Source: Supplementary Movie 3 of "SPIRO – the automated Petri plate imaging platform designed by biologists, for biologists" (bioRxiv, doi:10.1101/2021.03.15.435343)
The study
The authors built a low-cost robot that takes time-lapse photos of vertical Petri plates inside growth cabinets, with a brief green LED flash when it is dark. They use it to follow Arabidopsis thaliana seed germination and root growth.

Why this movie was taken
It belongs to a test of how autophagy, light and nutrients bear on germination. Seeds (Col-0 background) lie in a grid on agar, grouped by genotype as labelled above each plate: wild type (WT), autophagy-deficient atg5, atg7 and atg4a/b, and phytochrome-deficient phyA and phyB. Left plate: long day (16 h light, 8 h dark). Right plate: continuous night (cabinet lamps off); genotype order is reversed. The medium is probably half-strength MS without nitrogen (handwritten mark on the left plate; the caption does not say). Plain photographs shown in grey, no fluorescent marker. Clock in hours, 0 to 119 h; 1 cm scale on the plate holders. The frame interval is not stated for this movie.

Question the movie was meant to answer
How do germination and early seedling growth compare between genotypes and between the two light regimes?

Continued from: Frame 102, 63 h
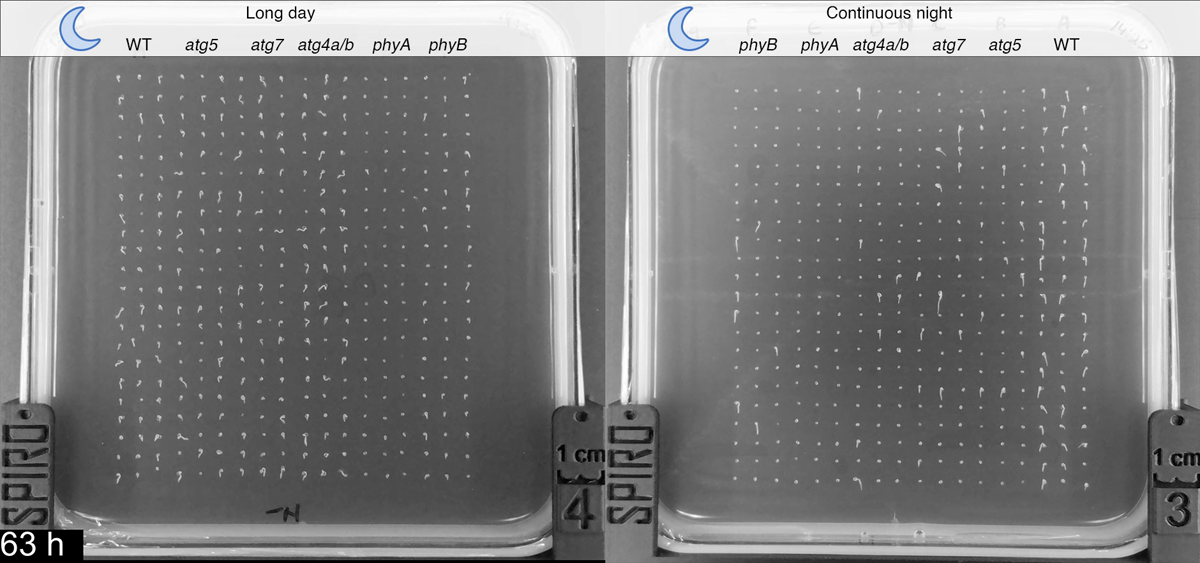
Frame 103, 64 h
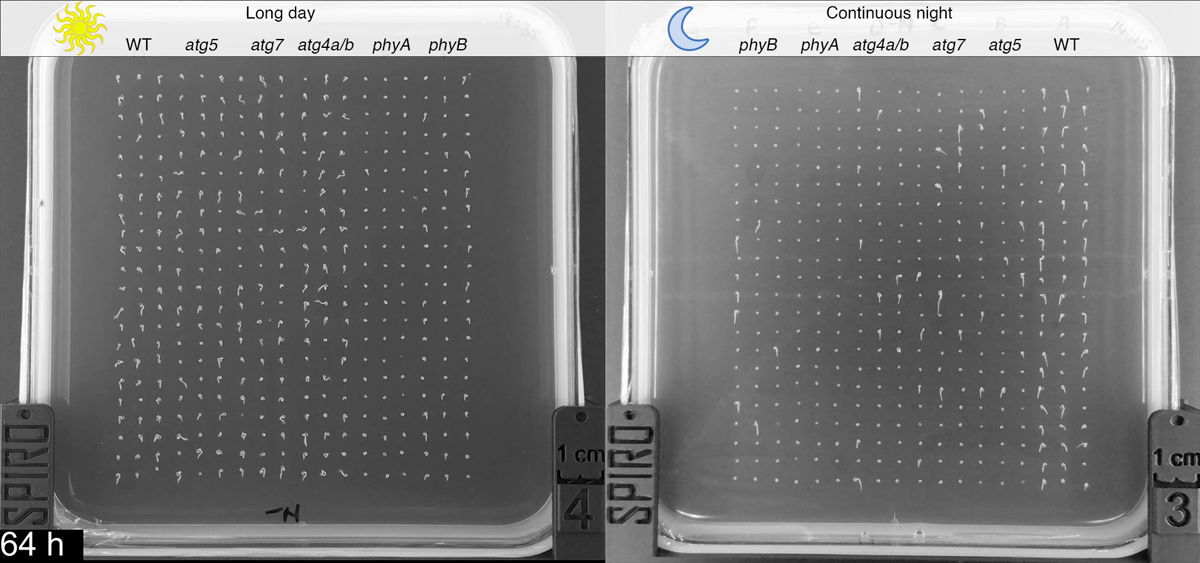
The long-day seedlings meet light for the first time with their radicles well out, so dawn now acts mainly on seedling growth. In other work, activated phytochromes and cryptochromes remove PIFs and inactivate COP1, letting HY5 build up, which restrains the hypocotyl and starts greening. Here the cotyledons probably remain largely inside their seed coats, so reserves must still pay for growth. For embryos that are still enclosed, the same light can renew gibberellin synthesis.

This short step shows no clear new emergence or measurable elongation in either regime; the crisper long-day outlines come from cabinet lighting.

In the clearer light, over a third of the long-day phyB seeds show hooked or straight radicles, whereas all but one of the phyA seeds beside them stay compact. Losing phyB is therefore no strong barrier here, probably because phyA and other phytochromes compensate. Intact phyB should likewise cover for missing phyA, so the phyA lag makes batch dormancy more plausible, though not proven.

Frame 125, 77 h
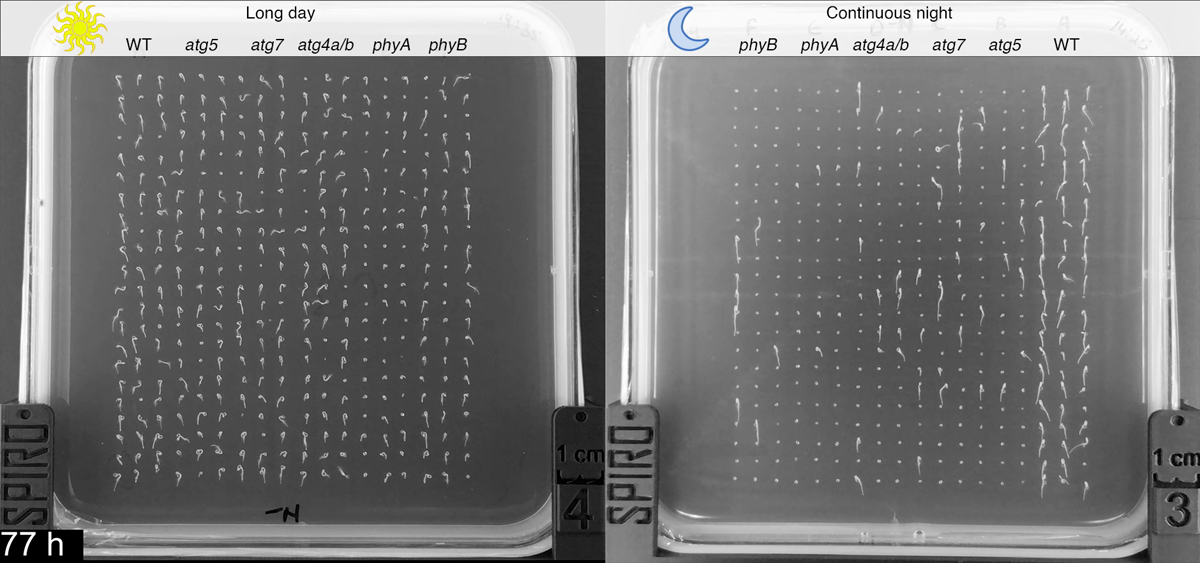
Loss of autophagy now shows as slower seedling growth rather than slower emergence. Among long-day seedlings that were already out by 63 h, WT adds about 2.5 mm and phyB about 2.3 mm, but atg5, atg7 and atg4a/b only about 1.5 mm. Because these seedlings started together, youth does not explain the gap, and phyB with intact autophagy does not share it. Poor recycling of seed protein could cause it; so could altered reserves, since atg5, atg7 and atg4a/b seeds store less 12S globulin (PMC6018931).

The long-day phyA embryos begin germinating in numbers between about 67 and 73 h, and by 77 h about 40% carry a short root. Missing phyA therefore delays germination here rather than blocking it. The new daylight may have helped through phyB, but commitment before dawn or slow loss of batch dormancy would look the same.

In continuous night, seedlings elongate more, typical WT reaching 4 to 7 mm, which fits etiolated growth with PIFs and COP1 active. Established dark phyB seedlings grow as much as WT and the atg seedlings somewhat less. Most dark atg and phyB seeds stay compact, so their main deficit there is in germination. A few dark phyA seeds have emerged, so phyA is not strictly required.

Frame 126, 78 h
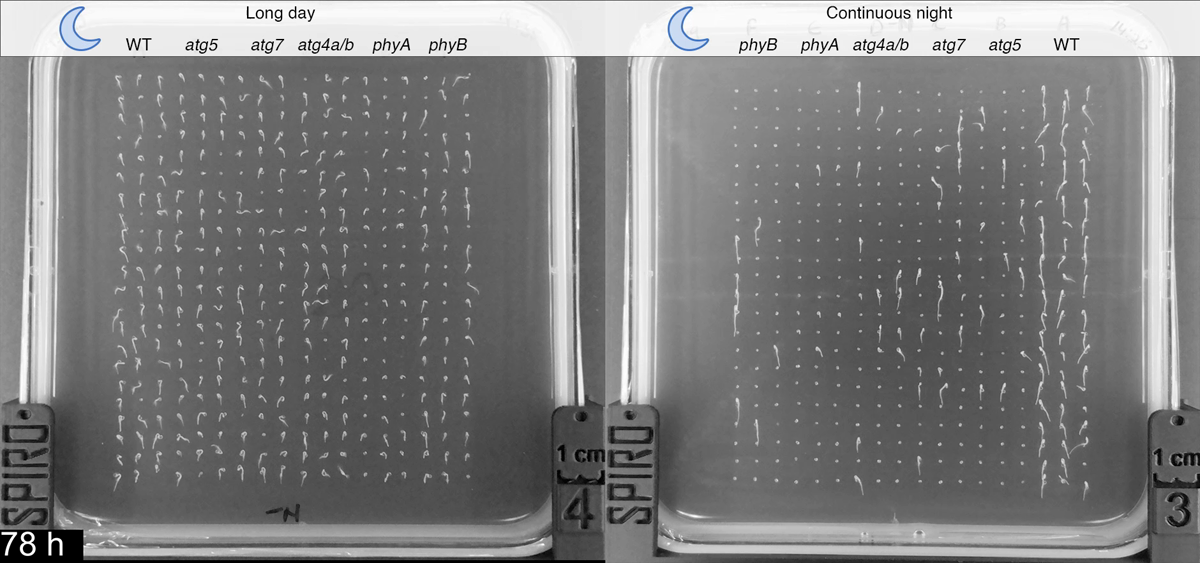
The long-day seedlings enter their fourth night, and this time the dusk falls on many germinated seedlings rather than on enclosed embryos. This short step brings no clear emergence or measurable growth in either regime. In long day, the phyA seeds that have germinated carry only short, often hooked roots and more than half are still compact, while most phyB seeds have germinated and are longer, so the phyA lag persists.

In other work, PIFs build up again at night and can drive hypocotyl growth once the clock's evening repression eases, so the coming hours could lengthen shoots as well as roots. Those two organs still cannot be told apart in most long-day seedlings.

The night also tests resources. In other work, autophagy helps leaves supply energy during darkness, but these seedlings probably still hold much of their oil. The long-day atg seedlings enter the night already growing more slowly than WT seedlings that emerged at the same time, so the lag did not need a night to begin. Whether darkness widens it will show if autophagic recycling matters more when no light is available.

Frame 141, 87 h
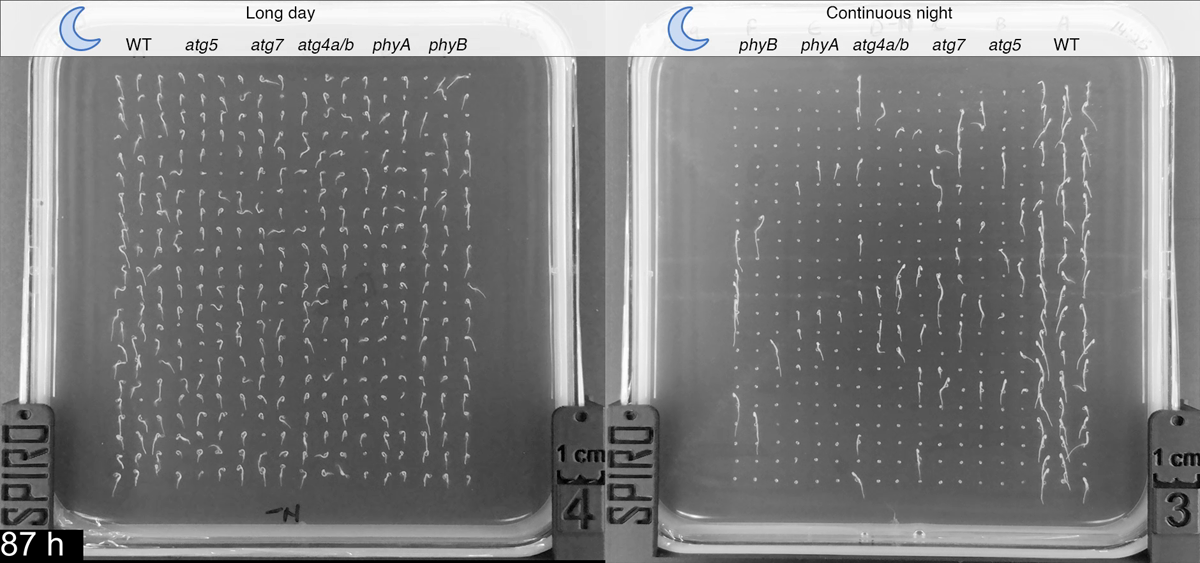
The seedlings spend this night elongating on stored reserves, and the atg lag widens in long day. Of seedlings already out at dusk, WT, phyA and phyB add about 1 mm or a little more by 87 h, whereas atg5, atg7 and atg4a/b add only about half a millimetre, many remaining short and hooked. phyA seedlings that emerged late still outgrow the older atg ones, so late emergence cannot explain the difference. A shortage of recycled amino acids or sugars fits, though atg seeds may also start with different reserves. More phyA seeds also germinate, most having a root by the end of the night.

In continuous night the WT seedlings lift a shoot: the closed cotyledon end rises clear of the seed coat, which stays behind as an empty ring on the hypocotyl, while the thin root grows down past the seed below. Such growth fits etiolation, probably fed by sugars made from seed oil. Established phyB seedlings elongate at least as much, and atg seedlings also lengthen, so darkness does not stop their growth; the larger atg deficit there is the many seeds still enclosed.

Several dark phyA seeds newly emerge, while phyB adds none. This weakens the idea that phyA is needed to sense the flash and favours slow release from dormancy.

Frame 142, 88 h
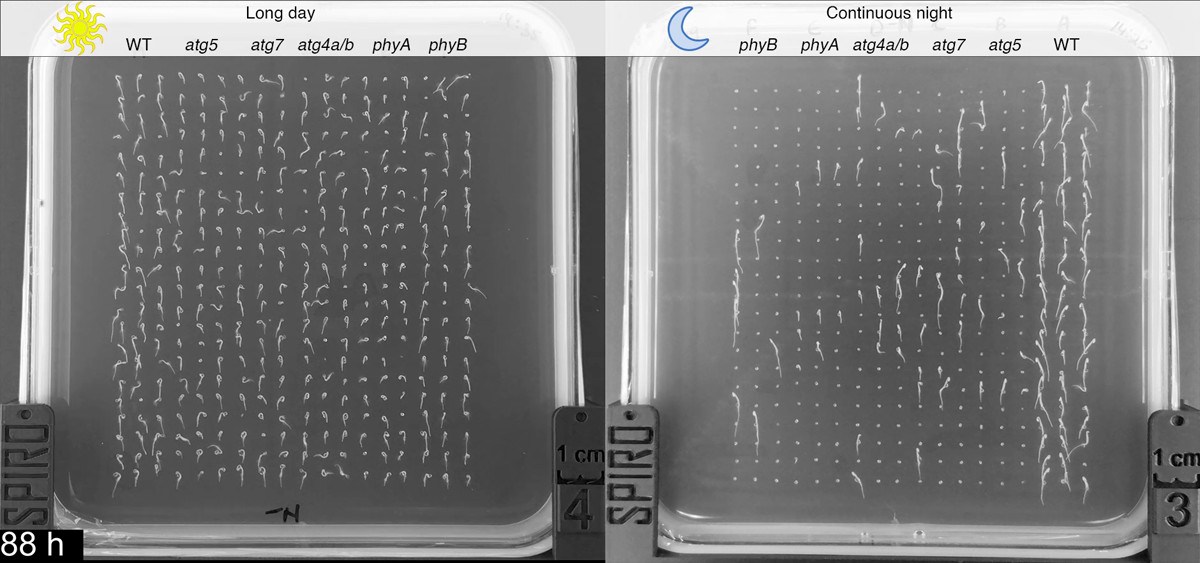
The long-day seedlings reach their fourth dawn, 24 h after the last, and most now meet it as germinated seedlings. This short step brings no clear emergence or measurable elongation in any genotype. The sharper outlines of WT, atg5 and atg7 come from cabinet lighting.

In other work, this light would restrain the hypocotyl and drive chloroplast development. If the medium lacks nitrogen, photosynthetic proteins would have to be built from seed protein, so nitrogen recycling by autophagy could matter still more; greening cannot be judged in grey.

The regimes can now be compared. In long day 80% or more of the seeds of every genotype have germinated. In continuous night WT has germinated almost completely, while about three quarters of the atg seeds and some 85% of the phyA and phyB seeds remain enclosed. Cabinet light therefore probably promotes germination in the mutant lots, phyA or phyB alone sufficing. Because phyA and phyB, with intact autophagy, do at least as poorly in darkness, the dark germination deficit is not specific to autophagy; an unusually non-dormant WT batch could contribute.

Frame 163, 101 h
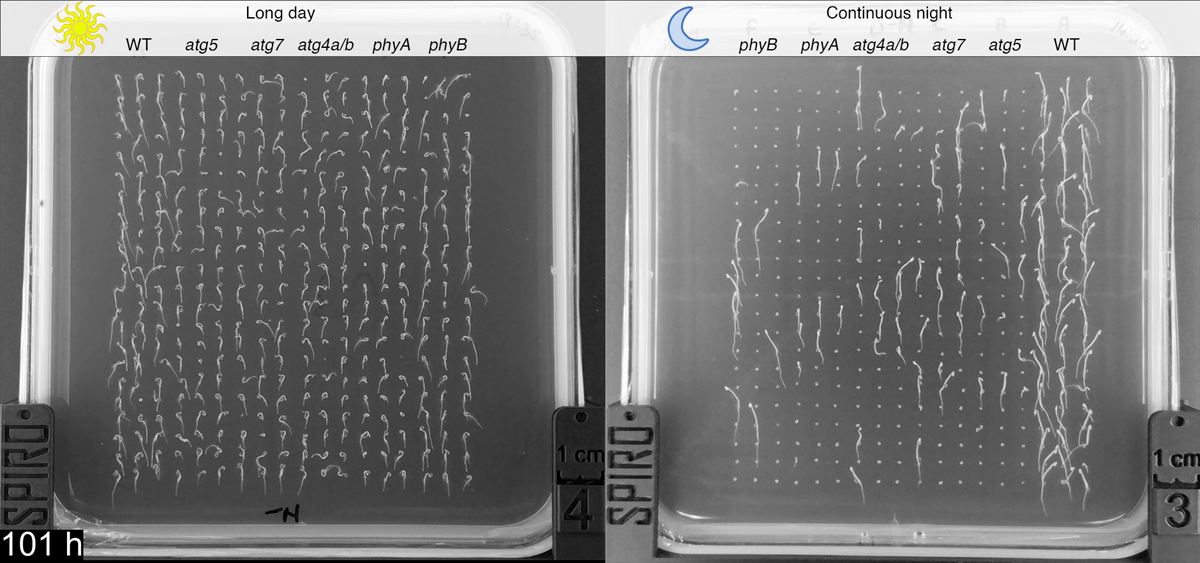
The dark-grown WT seedlings keep building an etiolated shoot. Their upper ends, tipped by a compact knob that is probably the closed cotyledons, rise further and arch away from the seed row, while thinner roots extend downward. Growth is gradual over the whole interval and fits PIF-driven cell elongation plus shoot gravitropism, which would carry a soil-buried seedling toward light.

Established dark phyB seedlings lengthen at least as much as WT, and phyA and atg seedlings also gain several millimetres, though a few atg ones stay short and curled. Only about eight new dark seeds emerge, mostly atg and one phyB, so the regime gap still lies mainly in germination.

In long day, seedlings already out gain about 2 mm in WT and about 1.5 mm in phyA, but only about 1 mm in the atg lines, even though phyA germinated latest. Late emergence therefore does not account for the atg lag, which fits a need for recycled nutrients in the growing seedling or poorer reserves in the seed. The phyA seeds nearly complete germination. Some long-day upper ends begin to uncurl, as light-driven hook opening would predict.

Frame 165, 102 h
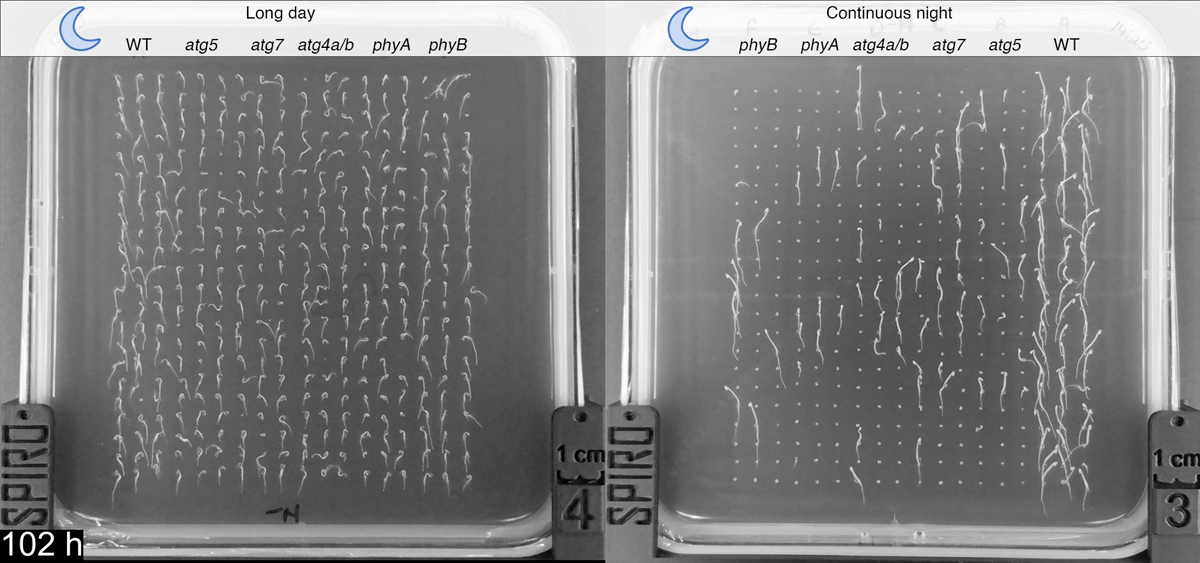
The long-day seedlings enter their fifth night, and no genotype visibly germinates or lengthens within this short step in either regime. In the close-up, WT, atg5 and atg7 seedlings keep the same lengths and bends, including the many curled upper ends; their softer look comes from flash lighting.

What differs from earlier dusks is the seedlings' probable fuel. In other work, Arabidopsis uses up most of its seed oil within a few days of germinating, while greening cotyledons begin to store daytime starch for the night. The oldest seedlings may therefore be partway through that handover, while the late-emerging phyA seedlings probably still hold more oil. The atg seedlings germinated as early as WT in long day, yet at the same age since emergence they are shorter. They may have used their reserves more slowly, had less usable reserve, or lacked the amino acids that autophagy releases for respiration and for new proteins. Length alone cannot separate these.

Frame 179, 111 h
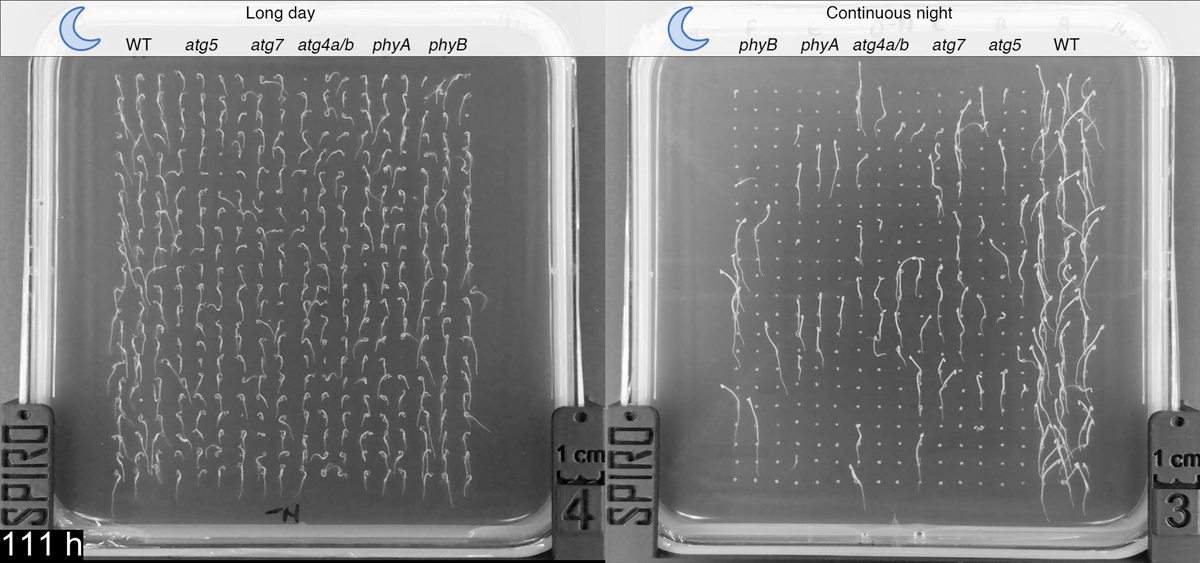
The continuous-night seedlings keep extending their etiolated shoots on what are probably shrinking oil reserves, though sugar in the medium cannot be excluded. WT hypocotyls push farther upward and lean across one another, and established phyA and phyB seedlings also lengthen gradually. Several atg seedlings extend a little, so losing autophagy has not stopped dark growth in seedlings that got out.

The seeds still enclosed barely change: one phyA and one atg5 seed appear to be just emerging. Most of the same genotypes germinated in long day, so if the seed lots match, these embryos are probably alive but held by high abscisic acid and too little gibberellin, rather than dead.

The long-day seedlings gain little overnight. WT, phyA and phyB roots extend by roughly half a millimetre or slightly more, and most atg seedlings by somewhat less, many keeping their bends. Growth is slower in every genotype than in the previous night, when WT and the phytochrome mutants added about a millimetre. Light-restrained hypocotyls would not slow roots, so limited carbon or nitrogen, as seed reserves run down, is a plausible brake.

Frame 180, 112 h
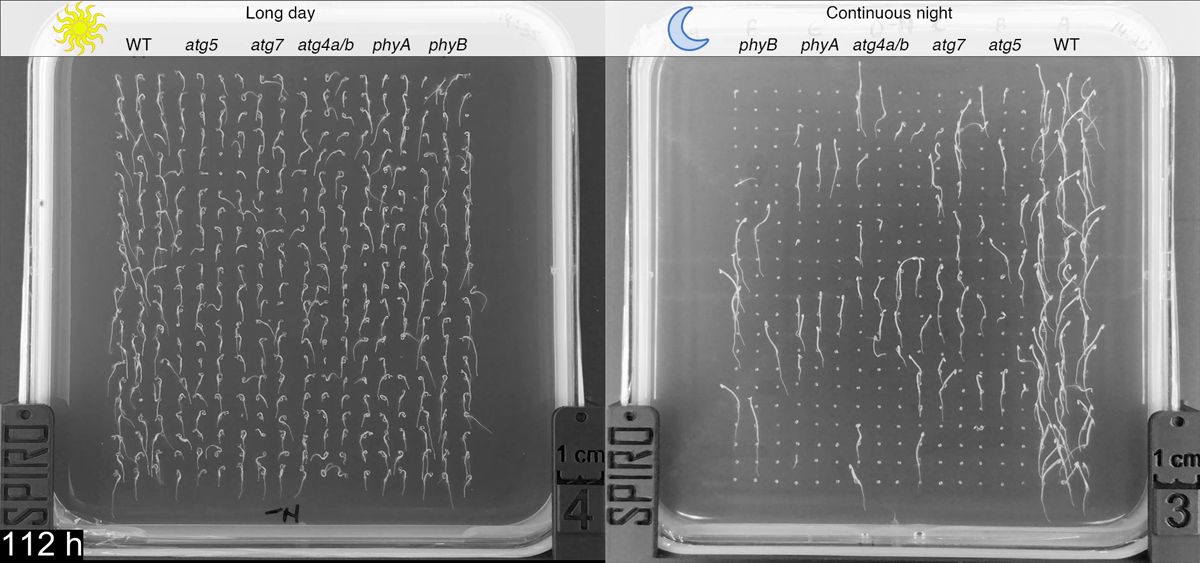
The long-day seedlings reach their fifth dawn, 24 h after the last, and the light now falls on shoots that should be starting to feed themselves. This short step brings no new emergence or measurable growth in any genotype under either regime. WT, atg5 and atg7 in the close-up keep their lengths and bends, and their crisper outlines come from cabinet lighting.

In other work, light opens the apical hook by lowering HOOKLESS1 activity and spreads the cotyledons, while sugar from the new photosynthesis travels to the root tip and sustains division there. Some upper ends in several genotypes already end in two short prongs, probably cotyledons that have left the seed coat and begun to part. Many others still curl, and part of each loop is probably the empty seed coat lying against the hypocotyl. Opening is therefore under way but incomplete. If nitrogen is absent, carbon supply may soon outrun the amino acids needed for growth, which is where autophagic recycling should help WT keep its lead over atg seedlings that emerged at the same time.

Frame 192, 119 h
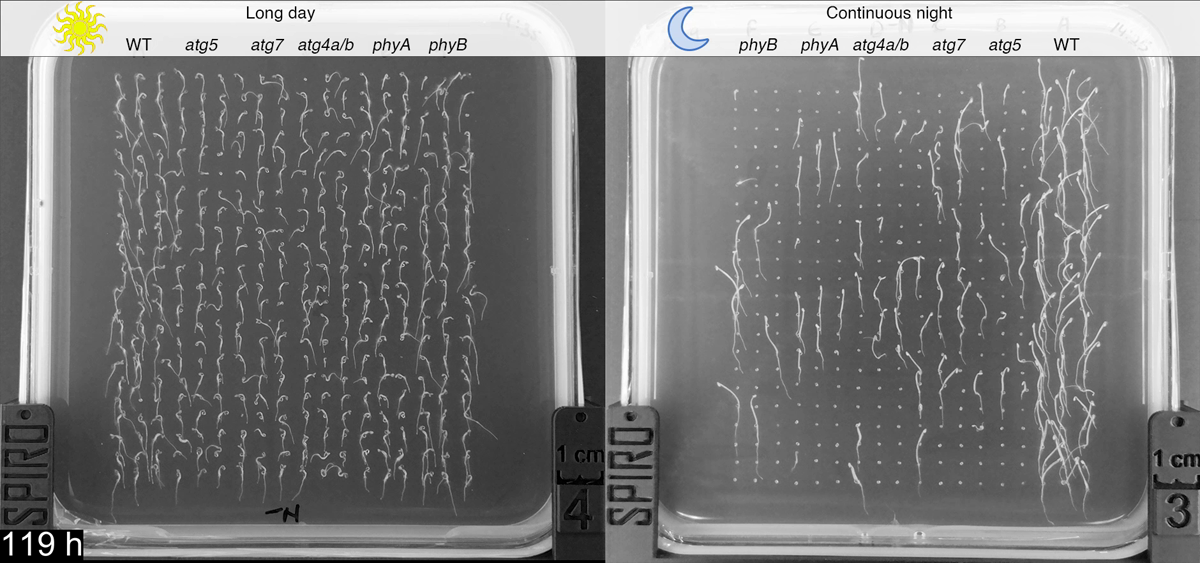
The seedlings grow slowly through this fifth day and continue to open their shoots. In long day, more upper ends are forked, probably parting cotyledons, though many still curl. WT and phyA seedlings that can be traced gain nearly a millimetre and the atg lines generally less, but crossing roots now make this interval hard to measure. Only a handful of compact seeds remain. Light-restrained hypocotyls probably account for the short shoots, while modest root gain could reflect limited carbon or nitrogen.

In continuous night, WT shoots still creep upward and lean, and established mutants lengthen too, so growth on remaining reserves has not stopped. One phyA seed emerges; nearly all other enclosed mutant seeds stay enclosed.

Overall, neither autophagy nor phyA or phyB alone is strictly required for germination. Cabinet light is associated with much fuller germination in all five mutants, whereas WT germinates well either way. In long day the atg lines emerge with WT but then grow more slowly at equal age, a deficit phyA and phyB do not share. Autophagy thus seems to matter for the seedling rather than for emergence, either through recycling now or through reserves laid down in the mother plant. Seed-lot dormancy still confounds the dark germination deficit.

